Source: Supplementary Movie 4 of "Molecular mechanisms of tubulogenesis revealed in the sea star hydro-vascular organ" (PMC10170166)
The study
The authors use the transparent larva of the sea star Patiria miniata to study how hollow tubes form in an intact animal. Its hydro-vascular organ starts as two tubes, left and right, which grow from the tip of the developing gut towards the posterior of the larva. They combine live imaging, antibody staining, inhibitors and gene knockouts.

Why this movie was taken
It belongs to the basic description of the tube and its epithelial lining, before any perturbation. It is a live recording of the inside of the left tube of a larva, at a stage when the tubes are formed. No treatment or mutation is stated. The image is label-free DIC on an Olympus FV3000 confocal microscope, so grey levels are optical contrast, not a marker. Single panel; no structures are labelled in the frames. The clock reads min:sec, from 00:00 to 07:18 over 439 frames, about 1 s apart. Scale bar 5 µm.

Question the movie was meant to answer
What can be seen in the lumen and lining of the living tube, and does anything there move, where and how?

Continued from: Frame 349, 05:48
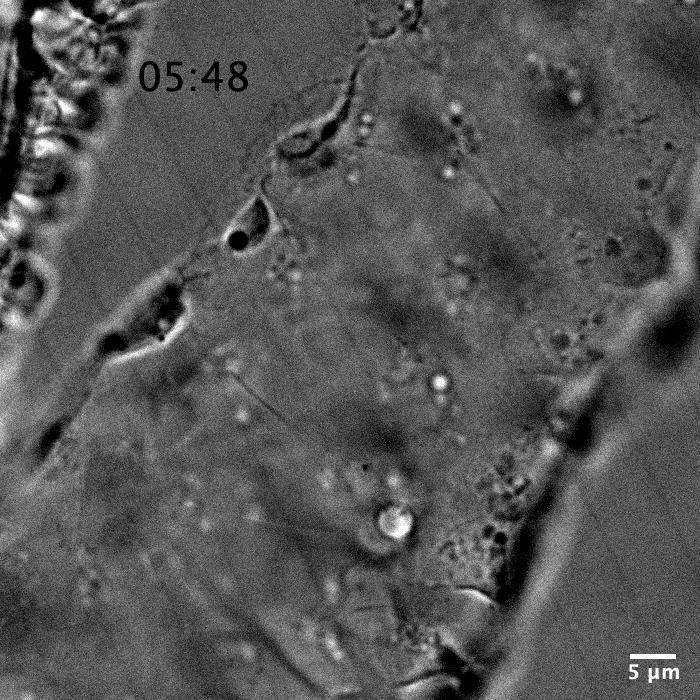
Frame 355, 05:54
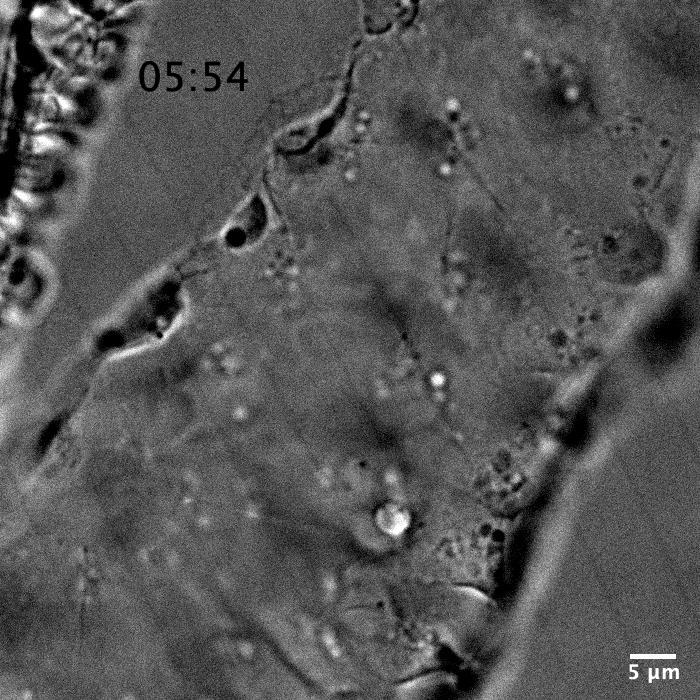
The lining's probable cilia again change one at a time. The one beside the longest wall cell holds its slant until about 05:50 and is gone at 05:51, while its granule cluster remains. The upper-lining cilium keeps its pose throughout, so the two are not moved together. The curved thread rooted at the lower end of the upper wall cell is faint at 05:51, then clear past the small cell's tip from 05:52, back on its earlier path. By 05:54 a thread also runs nearly along the tube from the mid-lining granule cluster while the upper-lining cilium is seen elsewhere. It lies close to the long-held pose of 00:52-01:27, so a preferred resting position of the mid-lining cell remains possible for that earlier thread too.

A dark line has sharpened beside the next cluster toward the ring-like body, near where a short thread rested for over a minute from 03:47; it is probably that cell's cilium rather than a cell border. A tiny dark granule also appears near the opposite wall. Both may partly reflect a small focus change accompanying the continuing drift of roughly 0.4 µm. The wall cells keep their shapes, and nothing visibly travels along the lumen.

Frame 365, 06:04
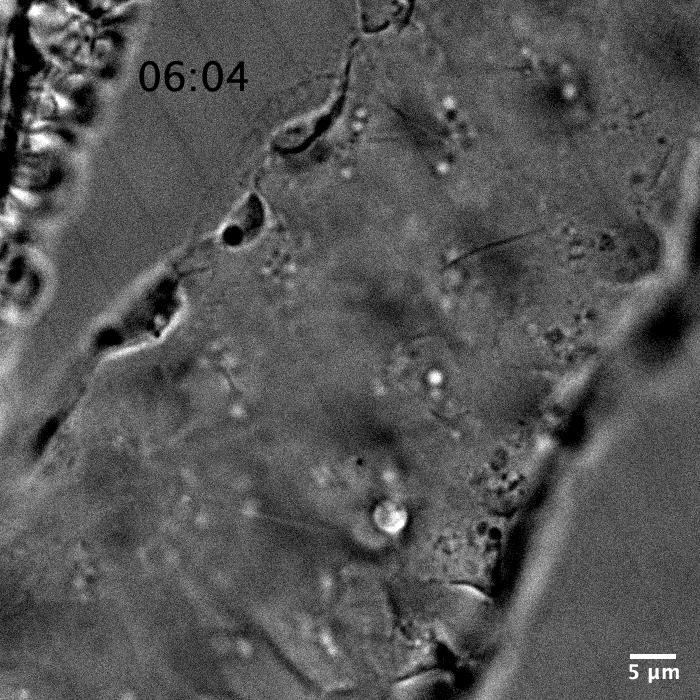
The probable cilium of the mid-lining cell makes one of its clearest changes of posture so far. At 05:54 it points nearly along the tube. By 05:59 a thread from about the same granule cluster lies across the lumen, some 70° away and up to about 15 µm long. It is lost at 06:01, then back at 06:02 and gently curved at 06:04. One anchored cilium swinging through the focal plane fits best, although its path is not resolved and a second cilium remains possible.

Its neighbours keep separate timing. Beside the upper wall cell, a thread of about 13 µm reaches straight across from 05:56 to 06:02, then mostly disappears. The upper-lining cilium holds its slant to 05:58 and is gone by 05:59; at 06:04 a thread lies on the other side of its cluster.

The dark line beside the next cluster toward the ring-like body vanishes by 05:56, and a short thread leaves the same cluster at a different angle at 05:56-05:57 and again at 06:02-06:04, as a cilium changing pose would. The epithelium shows only slight drift, without contraction or visible transport.

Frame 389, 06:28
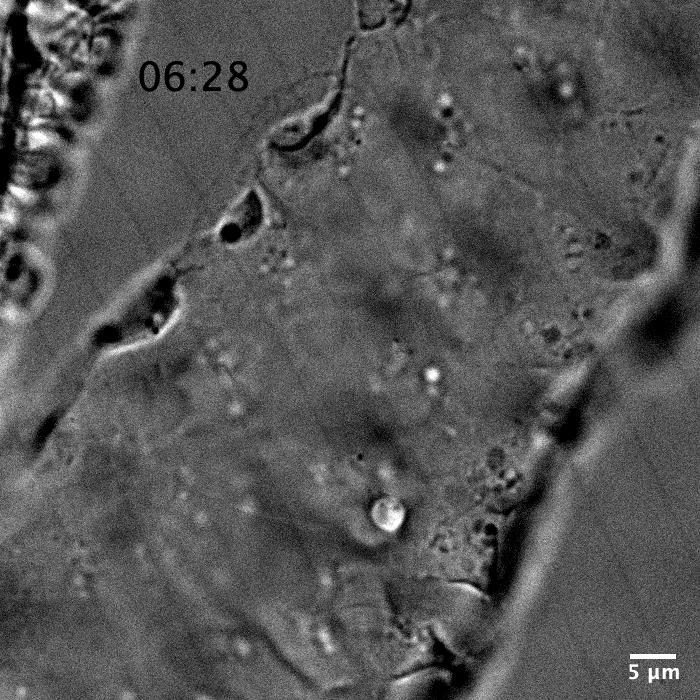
The lining's probable cilia continue to change one by one, and two now show different speeds. The mid-lining one is abrupt: its curved pose across the lumen is gone by 06:08, a steep one lies more along the tube at 06:12-06:14, a long thread is back across the lumen at 06:22, and only a short one is left at 06:24, gone by 06:25. A single cilium swinging through the focal plane would explain this, though neighbours are not excluded. The one rooted at the lower end of the upper wall cell is slow: back beside the small cell by about 06:10, it stays in view for most of the time to 06:28 while its line turns only gradually toward the lumen.

In the upper lining, the thread on the narrow-wall side of the granule cluster is gone by 06:08. By 06:28 a faint one of about 8 µm points away from the cluster's other side, so this cilium may have swung over.

The line between the two granular cells returns in its old place, which suits an anchored cilium with a preferred pose. The epithelium holds its shape, with only slight drift and no visible transport.

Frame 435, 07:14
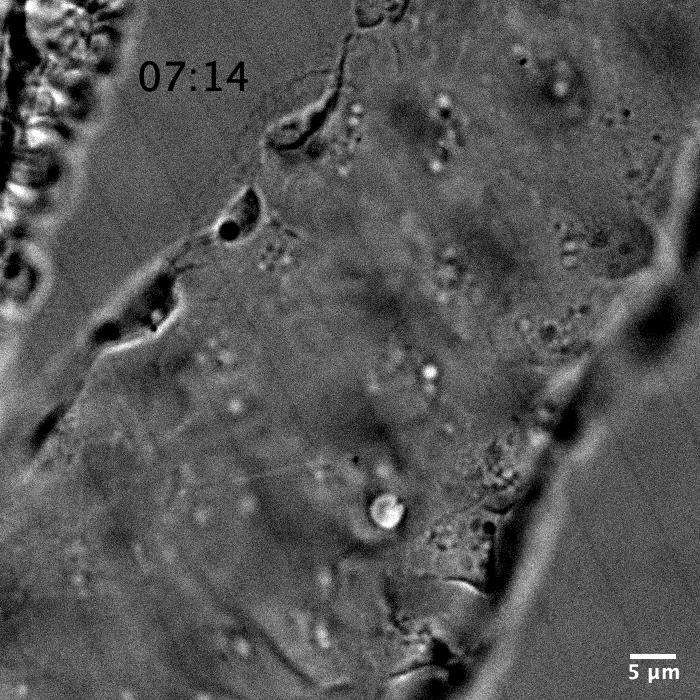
The lining's probable cilia still move and pause separately as the recording nears its end, and several turns are slow enough to follow. The curved thread rooted at the lower end of the upper wall cell tilts from about 60° to 45° off the cross-screen line's start toward the open lumen by 06:48, flickering on the way, and is then lost. A different cilium, beside the granular flattened cell, takes over in view at 06:53 as a long arc toward the tube's axis. It turns by about 13° in nine seconds, rests in that pose to 07:10 and is gone by 07:14. The upper-lining thread swings about 23° in five seconds, 06:48-06:53, then leaves, and visits again at 07:11-07:12. By 06:59 a steeper thread appears near the opposite wall and stays to 07:06. No shared stroke or transport shows.

A fine beaded line arching outside the upper wall cell, present throughout the recording, is still there at 07:14. Its persistence suggests a basal sheet, fibre or process of a neighbouring cell, not a cilium.

In a granular cell near the opposite wall, a vesicle about 2 µm wide disappears by 07:14 while other cells' granules sharpen, so drift or refocusing is likelier than secretion. The epithelium holds its shape.

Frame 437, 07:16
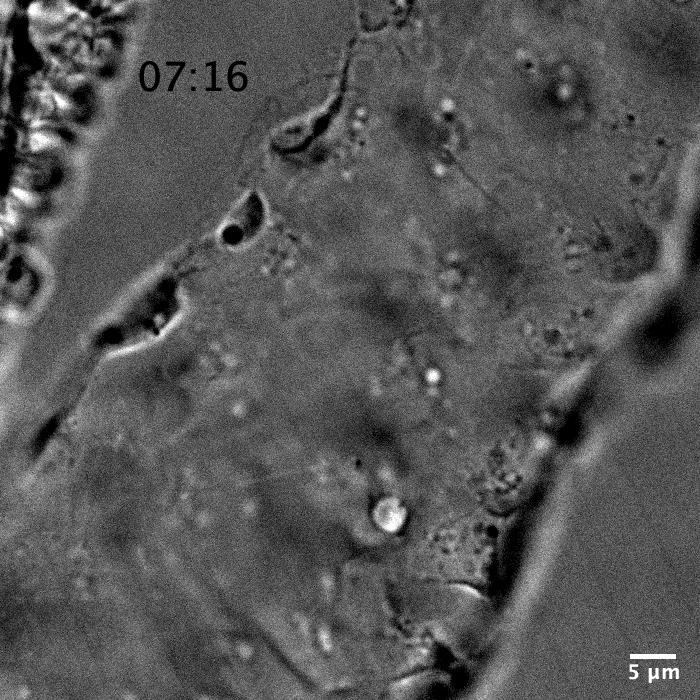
The upper-lining cell's probable cilium returns to the focal plane within about a second, while the rest of the epithelium keeps its arrangement. No thread shows beside its granule cluster at 07:14 or 07:15, but by 07:16 one about 9 µm long slants from the cluster's lower end toward the opposite wall. Reappearing beside the same cell suits an anchored cilium making a quick stroke or tilt, although one frame per second hides the path.

A faint line of about 9 µm, reaching from granules near the ring-like body toward the narrow wall, meanwhile weakens and is almost lost by 07:16. These opposite changes again suggest separate timing, but focus may contribute: the line between the two granular cells also fades.

The wall cells and ring-like body move together by about 0.5 µm without changing shape, so this is drift rather than contraction. The fine sheet or process outside the upper wall cell persists, and nothing visibly travels along the lumen.

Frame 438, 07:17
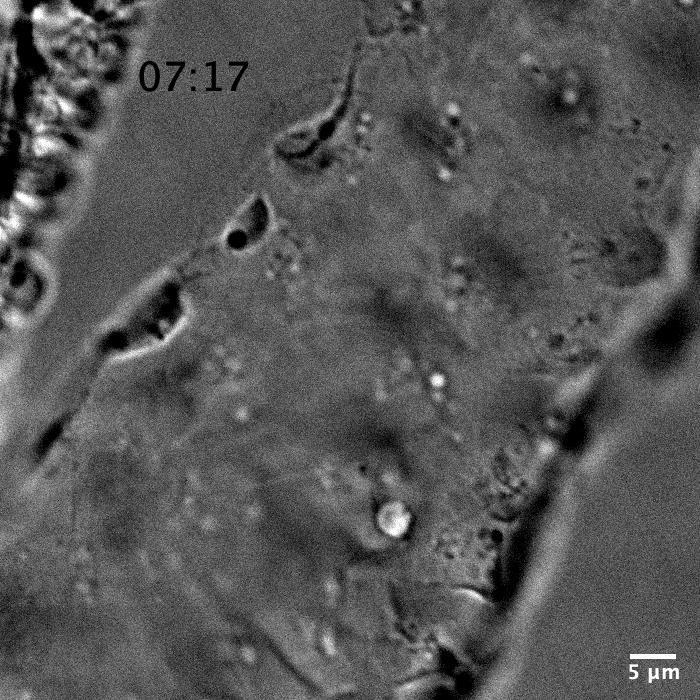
The upper-lining cell's probable cilium leaves the focal plane again after about a second. The thread that slanted some 9 µm from its granule cluster at 07:16 is almost lost at 07:17, while the cluster itself stays sharp beside the same neighbours. Such a brief visit fits an anchored cilium making a quick stroke or tilt, but the path is unresolved and a focus change could contribute. The fine line outside the upper wall cell weakens at the same moment, though it can still be traced, so it too probably lies near the edge of the focal plane.

The wall cells, ring-like body and neighbouring thick epithelium all move together by roughly 0.7 µm. The small wall cell keeps its large dark inclusion and outline, and the longest cell keeps its shape and short processes, so this is larval or stage drift, not contraction. Nothing is seen travelling along the lumen.

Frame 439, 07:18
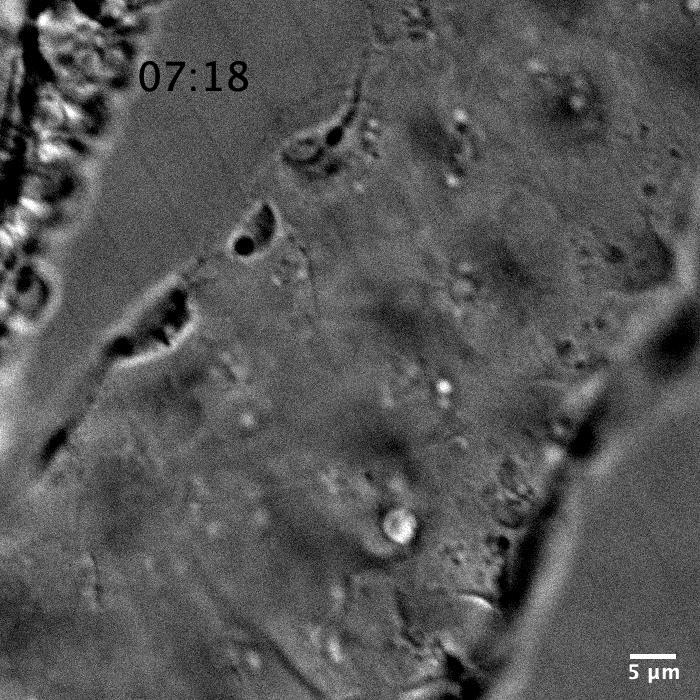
The granular flattened cell beside the small wall cell ends the recording with its probable cilium back in focus. At most a trace shows there at 07:17, but by 07:18 a curved one about 10 µm long runs past the granules and obliquely into the lumen, close to poses seen before. A shorter thread, about 6 µm, also appears in the face-on lining near the lower end of the narrow wall, while the upper-lining one stays away. Anchored cilia tilting into view would explain this, but the whole tube and the neighbouring thick epithelium shift by about 1 µm, so a focus change may contribute.

The wall cells keep their shapes through this drift. Over the whole movie, the lining shows thread movements that are probably ciliary, with long rests, slow turns and sudden changes timed cell by cell, above an epithelium without visible contraction. Whether they drive fluid remains undemonstrated, because no tracked particle travels along the lumen.

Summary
The hydro-vascular tube is a fluid-filled lumen enclosed by a very flat epithelium. Swollen cell bodies, joined by bridges about a micron or less thick, form the narrow wall, and face-on lining cells carry granule clusters. Apart from drift and small focus changes, these cells kept their neighbours and shapes for seven minutes, wall landmarks staying within about a micron of their places, with no visible contraction. Above them, threads about 10-15 µm long, probably single cilia, repeatedly changed pose. Some rested: one lay straight between the upper-lining and mid-lining clusters at 00:52-01:34, and a short one beside a neighbouring cluster held for over a minute from about 03:40. Some turned slowly: the thread by the upper wall cell swept about 20° at 05:17-05:27, and the upper-lining one about 23° in five seconds from 06:48. Others came and went from second to second, like the one crossing the lumen at 03:24-04:25 beside a lengthwise neighbour that stayed still. The thread rooted at the lower end of the upper wall cell returned at 02:30-03:11, 04:42, 05:52 and 06:10-06:48. Neighbours paused and moved on separate schedules. Cilia like these could stir or sense the fluid, but neither function was demonstrated.

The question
The movie answers the question partly. The lining is thin and granular, and thin threads in the lumen do move. They are probably cilia, and the authors' own caption calls them beating cilia. They appear along the narrow wall, across the face-on lining and near the opposite wall, as at 03:03, 05:37, 06:04 and 07:18. The movement looks like tilting or bending from anchored bases, because threads return beside the same granule clusters while the cells stay put, and some can be followed turning about a fixed root (05:17-05:27, 06:48-06:53). One frame per second cannot resolve beat frequency or stroke direction; sea urchin embryo monocilia, for comparison, beat about ten times a second (PMC5589754). Focus changes explain some disappearances, and without a marker ciliary identity is unproven here. No particle was seen travelling along the lumen, so fluid transport remains unanswered.

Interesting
1. The probable cilia hold poses for up to a minute or more, turn slowly, or flicker, each independently. Two in nearly the same place at 03:24-04:25 differed, one resting and one coming and going. This could mean cell-by-cell control or sparse motility, perhaps useful for mixing or sensing. I am confident of the long rests and slow turns, but fast beats could be aliased. Imaging at several hundred frames per second with tracer beads in the lumen would test beating and flow.

2. Threads often emerge beside granule clusters, for example in the mid-lining at 06:04. Vesicles may gather near the ciliary base, or simply around the nucleus where a flat cell is thickest. My confidence is low to moderate, since several roots are unclear. Staining acetylated tubulin, basal bodies, Golgi and nuclei would separate these options and count cilia per cell.

3. A fine beaded line arches outside the upper wall cell from the first frame to the last seconds, dimming only as the tube drifts at 07:17. It could be a basal sheet, matrix or a cell process; the captions of the paper's other movies report filopodia extending from tube cells during elongation. My confidence is low. Membrane, laminin and actin labels, or electron microscopy, would identify it.

